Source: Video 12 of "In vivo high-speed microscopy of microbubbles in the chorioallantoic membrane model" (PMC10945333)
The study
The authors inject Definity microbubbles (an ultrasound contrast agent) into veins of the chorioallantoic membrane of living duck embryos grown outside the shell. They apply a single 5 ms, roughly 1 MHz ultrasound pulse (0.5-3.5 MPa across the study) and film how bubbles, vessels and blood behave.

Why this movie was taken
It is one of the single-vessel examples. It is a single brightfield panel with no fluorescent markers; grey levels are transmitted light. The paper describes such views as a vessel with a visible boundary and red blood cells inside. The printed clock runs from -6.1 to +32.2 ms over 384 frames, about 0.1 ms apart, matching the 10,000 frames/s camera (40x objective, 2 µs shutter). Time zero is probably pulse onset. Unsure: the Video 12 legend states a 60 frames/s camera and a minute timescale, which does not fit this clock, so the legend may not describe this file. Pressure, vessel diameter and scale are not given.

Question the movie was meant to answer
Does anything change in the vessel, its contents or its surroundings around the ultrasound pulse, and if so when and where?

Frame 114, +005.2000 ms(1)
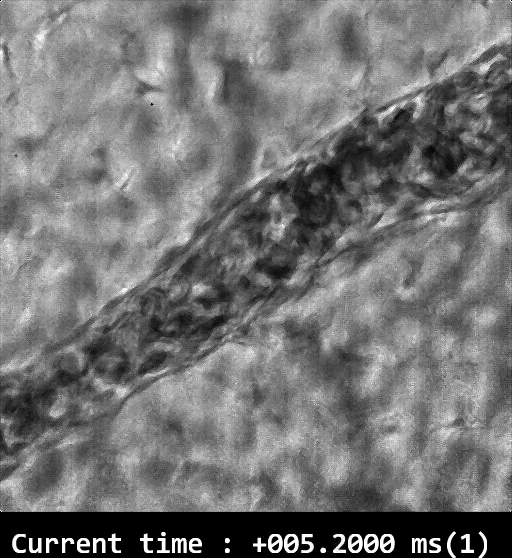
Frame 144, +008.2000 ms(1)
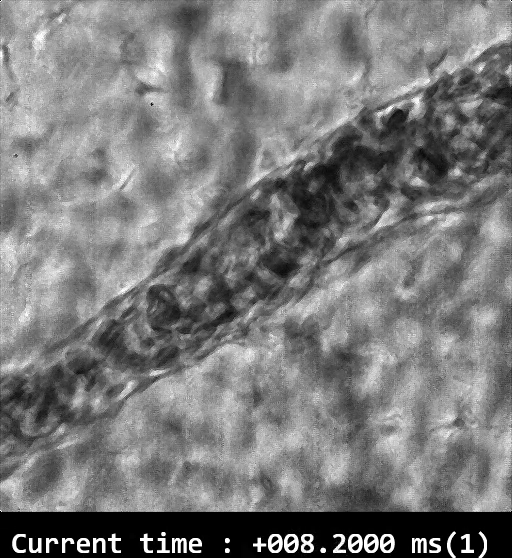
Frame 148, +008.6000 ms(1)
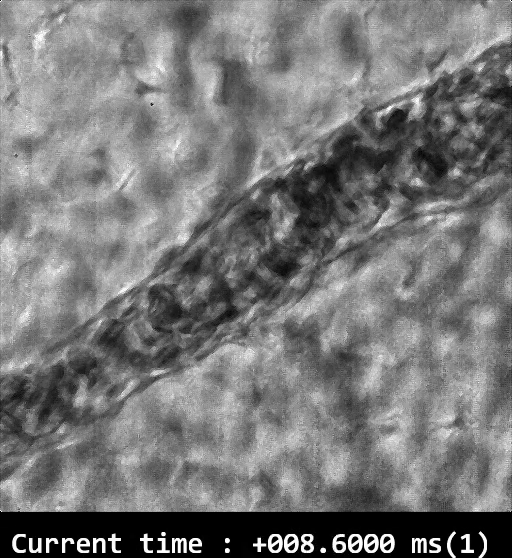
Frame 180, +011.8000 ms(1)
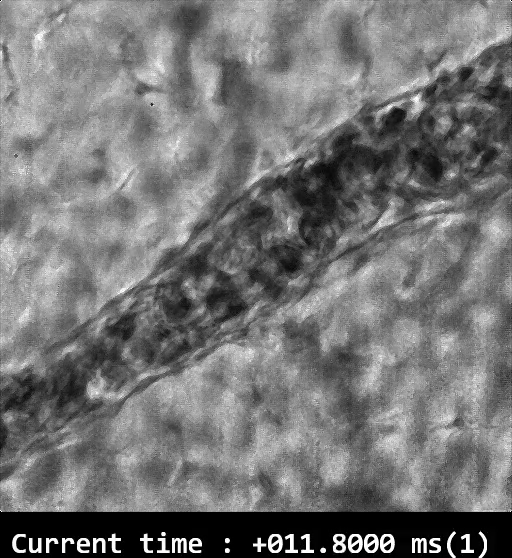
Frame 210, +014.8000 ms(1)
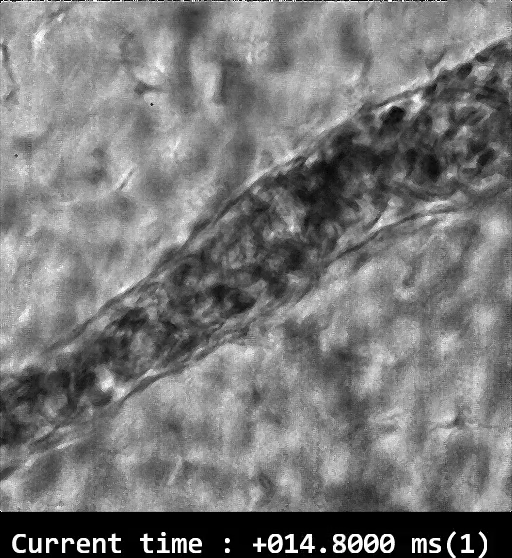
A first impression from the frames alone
A pale wedge and a grey band separate the red cell column from the outer lower wall line and persist to the end. Before the pulse, red cells lie almost directly against the lower wall. Afterwards the outer line stays close to its old course, but the dark column is set inward along much of its length. A bright wedge and a grey band running parallel to the wall lie between them, and both last about 27 ms. The notes list several fine parallel lines as endothelium plus coat but do not follow the gap. If the band is the inner wall layer, the endothelium may have been pulled off its support. In other microvessels, bubble collapse has been linked to inward wall pulling and layer separation. A cell-free plasma layer with a red cell file along the wall, or a changed focal level, could look similar.

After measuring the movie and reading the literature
Red cells pulled aside leave a pale gap
After an ultrasound-driven bubble fires in a living vessel, the packed red cells sit closer to one wall and a pale strip along part of the opposite wall widens, which looks more like cell-poor plasma than a torn-off lining, although no tracer was used to prove it.

What could not be tested comes first: one brightfield plane, with no plasma tracer, labelled lining or electron microscopy, cannot show what fills the pale strip or whether the lining is attached.

The first reader saw a pale wedge and grey band open along the lower wall and suggested the inner layer had been pulled off. The widening is real in 2 of 4 stretches and lasts to the final frame in 1 (s=160-210: 18 px before, 24.5 just after, 30 at the end). The next stretch opens from 6-7 to 13-20 px, then closes to 4.5 at the end. One stretch has a gap beforehand that does not widen, and one never has a gap. So red cells did not lie directly on the wall everywhere before, and the parallel lines on the right are partly old. Blur is limited to the pulse (frames 62-111), and drift is under 2 px.

The clearer change is in the cells. At time zero a dark bubble-like mass appears at the upper right, cells crowd the upper wall and lower-wall stripes are displaced inward, relaxing over about 3 ms. In the two stretches that open, the dark column ends 15-16 px further from the lower wall, and the pale margin on the upper side fills with cells. Cells moved aside, with plasma or sparse cells in their place, is the simplest reading, about 70%. That the bubble caused it rests on timing and position.

The motion test is mixed. At s=110-150 the pale zone creeps 8-12 px late in the movie while wall and outside tissue move under 2 px, as lumen contents should. At s=150-210 late creep is similar to the cells, but outside tissue also reads 4.5 px, so it proves little; early on, the inner strip stays with the wall. At s=210-270 the near-wall band does not move while cells do. These last results go against plasma there and fit wall structure or stagnant material. A short new dark line is unexplained, so a small lift of lining is not excluded (8%).

In Video 5 the cell edge opposite the bulge retreats by 51 and 29 px in 2 of 3 near rows, and not far away. Four more movies were only viewed.

The source paper already reports cells drawn to the bubble and local wall deformation, and cites detachment from others. Fig. S8B is this vessel, dark close to the lower wall at 1 min. What is left is a modest detail of a known effect.

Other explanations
(1) Inner wall layer lifted off its support: about 10%. For: a local new dark line at s=165-225, transient inward displacement of the lower wall, near-wall strips that stay static early, and detachment seen by electron microscopy in earlier work quoted by the source. Against: no continuous new layer, a gap before the pulse in 2 of 4 stretches, creep with the contents at s=110-150. Not testable from one brightfield plane. 
(2) Existing wall layers re-displayed by vessel tilt, rotation or loss of cell contact: about 17% as the main cause, likely a contributor at s=210-270. For: lines there beforehand, static band, background correlation below 1. Against: the column shifts 15-16 px and the upper margin fills. 
(3) Lasting global focus change or display artefact: about 3%. Blur is confined to frames 62-111.

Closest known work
Nearest, opened: PMC10945333 (source). Same: red cells pulled toward the bubble, local asymmetric wall deformation. Left as new: only a measured pale strip on the opposite side, in part of one vessel, with a similar asymmetry in one other movie. PMC11798480 (opened by passages): bubble-driven distension and tissue displacement in brain microvessels; no layer separation in the passages returned. PMC10405856 (review, opened by passages): endothelial damage exposing basement membrane; no live view of a lifted layer in those passages. PMC3790673 (abstract only): near-wall cell-free layer in ordinary flow. The original rat mesentery detachment papers were not found or opened.

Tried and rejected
Global focus or drift as sole cause: rejected. A wholly new wall layer along the gap: not supported; line counts are local and unstable. A gap along the whole lower wall: rejected, 2 of 4 stretches. Pre-pulse drift test: uninformative, everything moves at most 0.7 px along the vessel in about 6 ms; the same method does find visible motion, lower-left blood +11 to +26 px in frames 200-380. Post-pulse drift test: mixed, as stated. One gap script was cut off and one failed; widths come from a check only.

